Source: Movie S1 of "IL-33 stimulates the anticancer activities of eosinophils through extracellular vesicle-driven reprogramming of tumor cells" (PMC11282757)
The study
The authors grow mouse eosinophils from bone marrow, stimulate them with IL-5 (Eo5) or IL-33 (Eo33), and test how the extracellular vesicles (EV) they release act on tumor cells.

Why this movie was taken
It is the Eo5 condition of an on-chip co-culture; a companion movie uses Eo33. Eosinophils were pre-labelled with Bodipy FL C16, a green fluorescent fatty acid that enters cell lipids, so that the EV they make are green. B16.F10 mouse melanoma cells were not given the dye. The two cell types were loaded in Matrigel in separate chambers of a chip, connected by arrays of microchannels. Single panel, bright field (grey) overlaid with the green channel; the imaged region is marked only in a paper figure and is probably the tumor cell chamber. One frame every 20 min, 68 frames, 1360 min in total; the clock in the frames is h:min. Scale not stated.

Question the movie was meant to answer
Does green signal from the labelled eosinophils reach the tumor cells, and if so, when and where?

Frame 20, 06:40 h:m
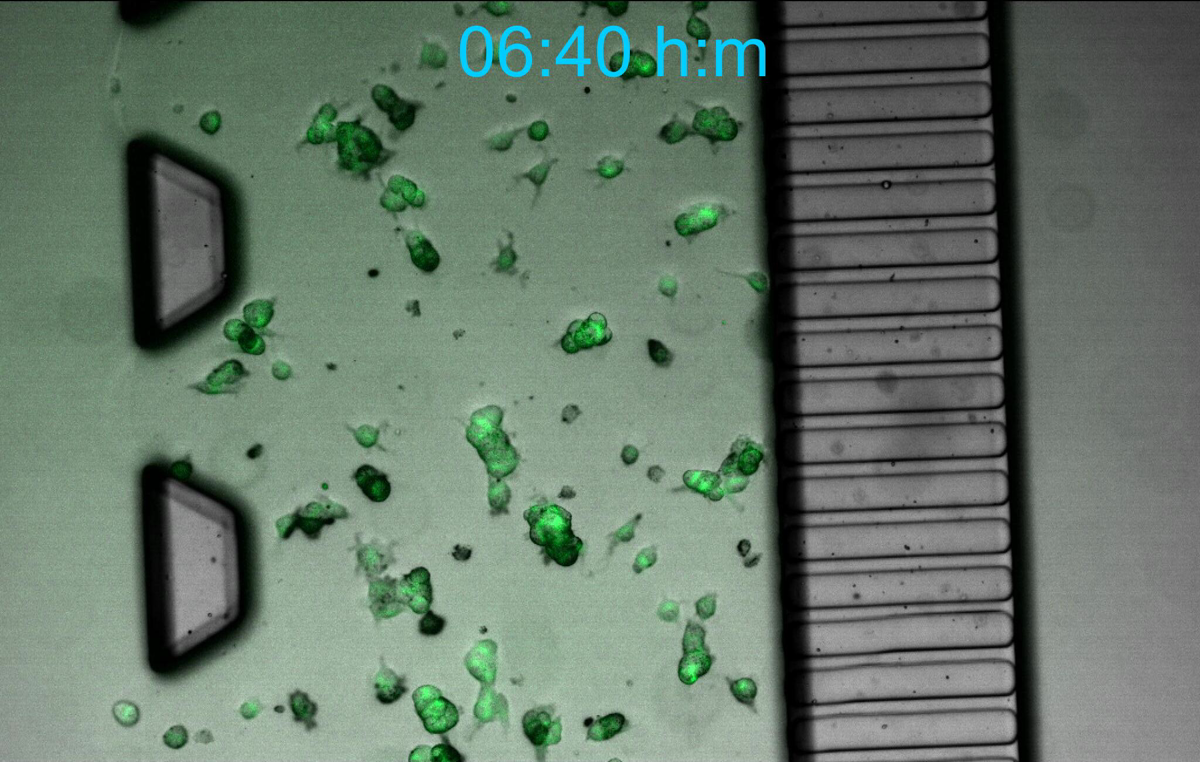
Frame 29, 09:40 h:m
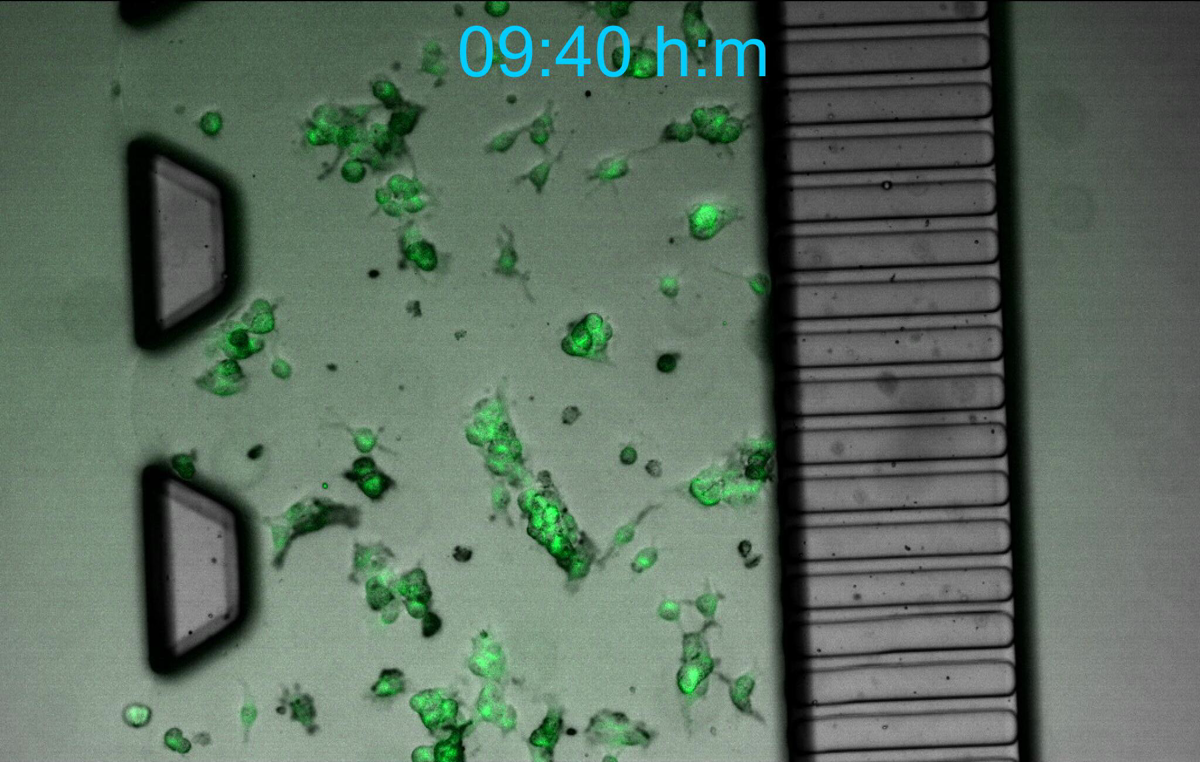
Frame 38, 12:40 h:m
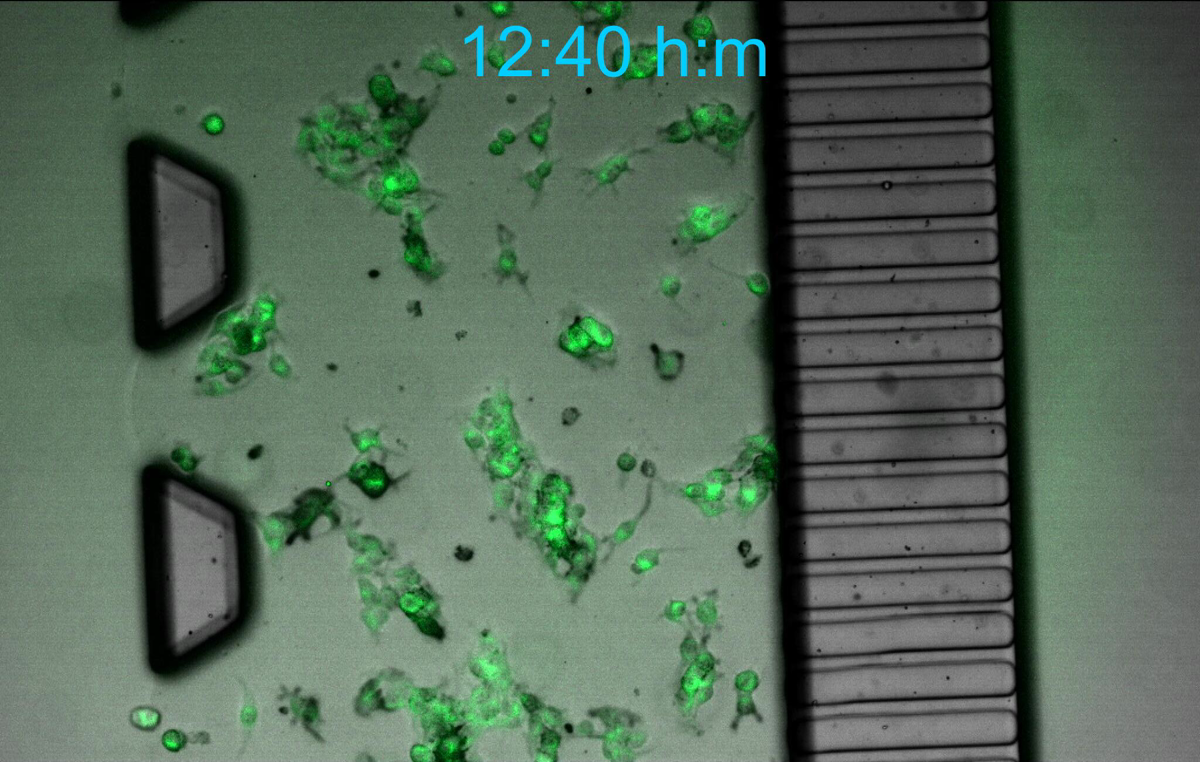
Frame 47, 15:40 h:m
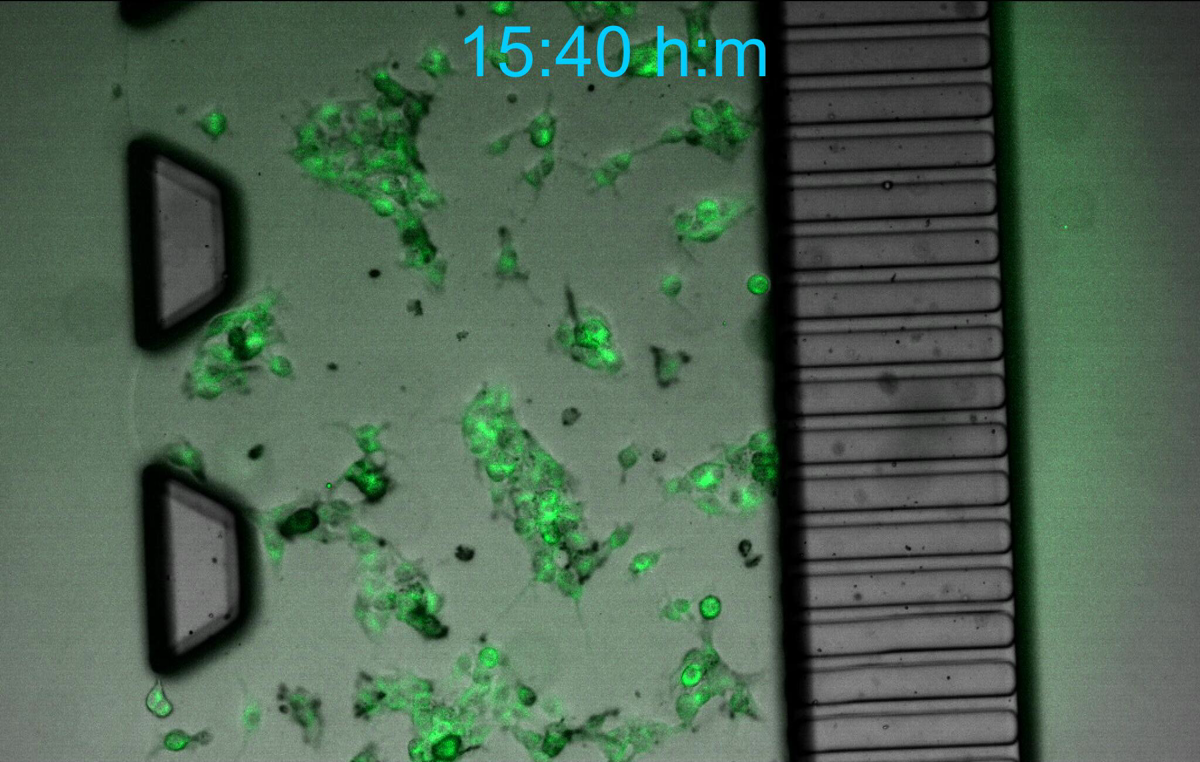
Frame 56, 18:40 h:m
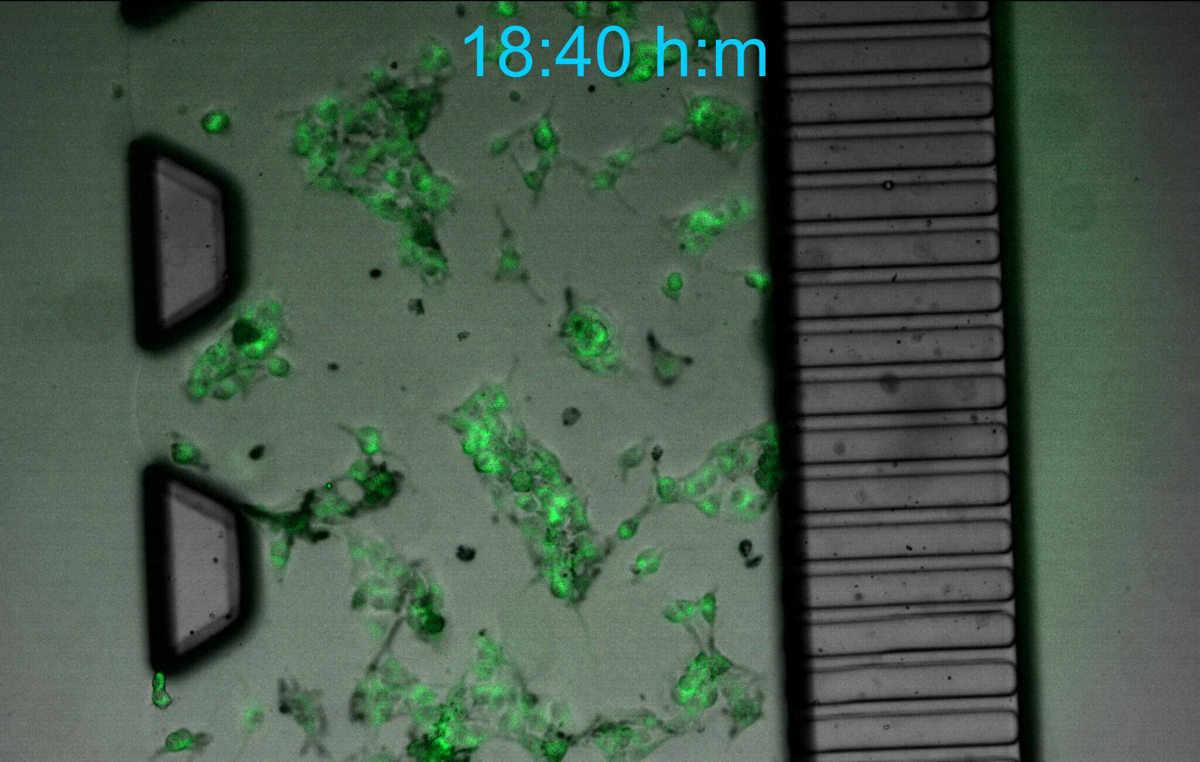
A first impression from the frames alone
The second, larger label rise beyond the channels does not cross into the tumor gel. Frames: far-side haze rises early, falls as the tumor side fills, then rises again from about 07:20 and steeply after 11:00, with no matching gel rise. The same compartment is thus apparently coupled to the tumor side once and not again. Inference: the late label may be in a different form (cells, large debris, aggregates or matrix-bound lipid rather than a mobile carrier), flow may have stopped, or tumor cells may remove label as fast as it arrives. A late release by dying eosinophils would also fit. Labelled specks seen there around 13:40 could belong to this phase.

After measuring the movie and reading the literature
Late green wave returns; tumor gel responds weakly
In a chip where dyed eosinophils pass green label towards melanoma cells, the medium channel between them turns green a second time after about 11 hours; in this chip the tumor gel brightens only slightly, in the one sister chip it brightens clearly about an hour later, and the cause of the difference is untested.

The tests that matter most went partly against my first reading. I had thought the Eo5 gel answered weakly because it was already loaded; a simple exchange model tuned on the first wave predicts a large second gel rise that is not there. I had thought a slug of label flowed past; along the Eo5 channel the second rise has no front. So the first reader is right that, in this one chip, channel and gel seem less coupled in the second wave. Why is untested.

Dyed eosinophils lie out of view. The image shows the tumor gel, its microchannels and the edge of a central channel of plain medium (Fig. 2B), not the donor chamber.

The second channel rise is real and occurs in 2 of 2 time-lapse chips with the same timing: 20% at 11.0 h and half at 12.7 h. Channel-to-gel ratio in Eo5 changes sixfold within the same frames, so lighting does not explain it. It exceeds the first peak only modestly, 39 against 33.

A complete barrier is not shown. Pixels never covered by cells beside the channels gain 15%, and 12-18% relative to the outer medium strip. Spreading cells may contribute. The gain, 2-3 units against 27 in the channel, is far below the first wave.

In Eo33 the gel and the outer strip both rise at about 13.6 h, 1.2 h after the channel. Late label therefore reaches the tumor side there, but not provably through the microchannels: in its first wave label came from the outer medium side, while the channel stayed dim. Filling of the gel is thus not a clean measure of coupling across the channels.

I favour changing transport between unregulated reservoirs (about 45%). A non-crossing label form is possible (15%): green specks occur in 5 Eo5 frames and none in Eo33, too few to be the haze. Synchrony could come from a common late release by eosinophils or from an event on the shared stage; the two movies share jitter (r=0.57).

The paper gives uptake by 5 h, 18 h stills and confocal end points, not kinetics. The nearest work, PMC8998828, uses a barrier that passes solutes but blocks vesicles. That control, an eosinophil-free dye chip, and imaging of all chambers with levelled reservoirs would settle the matter.

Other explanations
A. Late label is in a form that cannot cross (debris, aggregates, large vesicles): 15%. For: coupling in Eo5 falls in the second wave; specks appear in that phase. Against: the haze is diffuse with at most one green speck in 5 frames; Eo33 has the same channel rise with almost no specks and its gel brightens, though perhaps by another route; Eo5 gel beside the channels does rise slightly.
B. Second release by ageing or dying eosinophils, about 10 h: 25% as the source; compatible with A or flow. For: same onset in 2 of 2 chips; near-simultaneous rise along the Eo5 channel. Against: eosinophils never seen, no viability data.
C. Tumor cells remove label as it arrives: 15% as a main factor. For: whole-gel and cell signal rise (27.4 to 33.9; cell mean 33.5 to 38.6). Against: area grew as well, gain is far below the first wave, and Eo33, with more cells, shows more gel haze.
D. Microchannels or gel obstructed in Eo5: 15%. Would give the drop in coupling. Against: Eo33 is more confluent yet brightens. No test possible; channel interior is clipped near zero.
E. Shared event on the stage (temperature, medium levels): 30% as the trigger. For: both onsets coincide; the two movies share jitter (gel/gel r=0.57, p=0.0003; other lags -0.22 to 0.12), so very likely one acquisition. Against: no record of any event near 10-11 h; the visible bright-field jump is at frame 58.
F. Display or lamp artefact for the whole finding: under 5%.
Probabilities overlap, because source, trigger and transport are separate questions.

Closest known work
PMC8998828 (opened, passages): nearest. Vesicle exchange between chambers across Matrigel, size-selective, with a PEGDA barrier that passes solutes only. Same question of what crosses; differs in cells and has no late second wave in the passages read.
PMC11282757 (source, opened): same data, uptake by 5 h; no compartment kinetics.
PMC6895824 (opened, passages): a related chip from the same group with eosinophils in the central chamber; migration, not label.
PMC5699187 (opened, passages): lipophilic dye reaches cells without vesicles via proteins and lipoproteins; differs in dye and labelling.
PMC6541372 (abstract opening only): exosomes deliver fatty acids to cardiac cells.
Eight searches found no second label wave of this kind. What is left as new: the synchronous late rise in two chips and the weak gel response in one.

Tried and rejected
- 'Gel already loaded' as the cause of the weak Eo5 response: came out against.
- Travelling slug front in the Eo5 second rise: not found.
- Exchange fits are poor: rms 4.1-4.9 in first waves with a parameter at its bound; Eo33 second wave fits better (k 0.39 per h, rms 2.8); Eo5 second wave k 0.003 with the scale factor also at its bound. Used for direction only.
- First empty-gel mask (3% texture) gave no pixels; replaced in a check.
- Per-frame cell mask shifts when bright field doubles at frame 58 and marks over 90% of Eo33 gel as cell in most later frames; Eo33 values and its central-channel values not used.
- First dark-speck count followed noise; redone with a noise-scaled threshold, the late Eo5 excess is modest and crude.
- Microchannel interior is clipped near zero in Eo5; in Eo33 it falls from the gel side, possibly out-of-focus gel light.
- Absolute comparison between movies not attempted; display gain unknown.

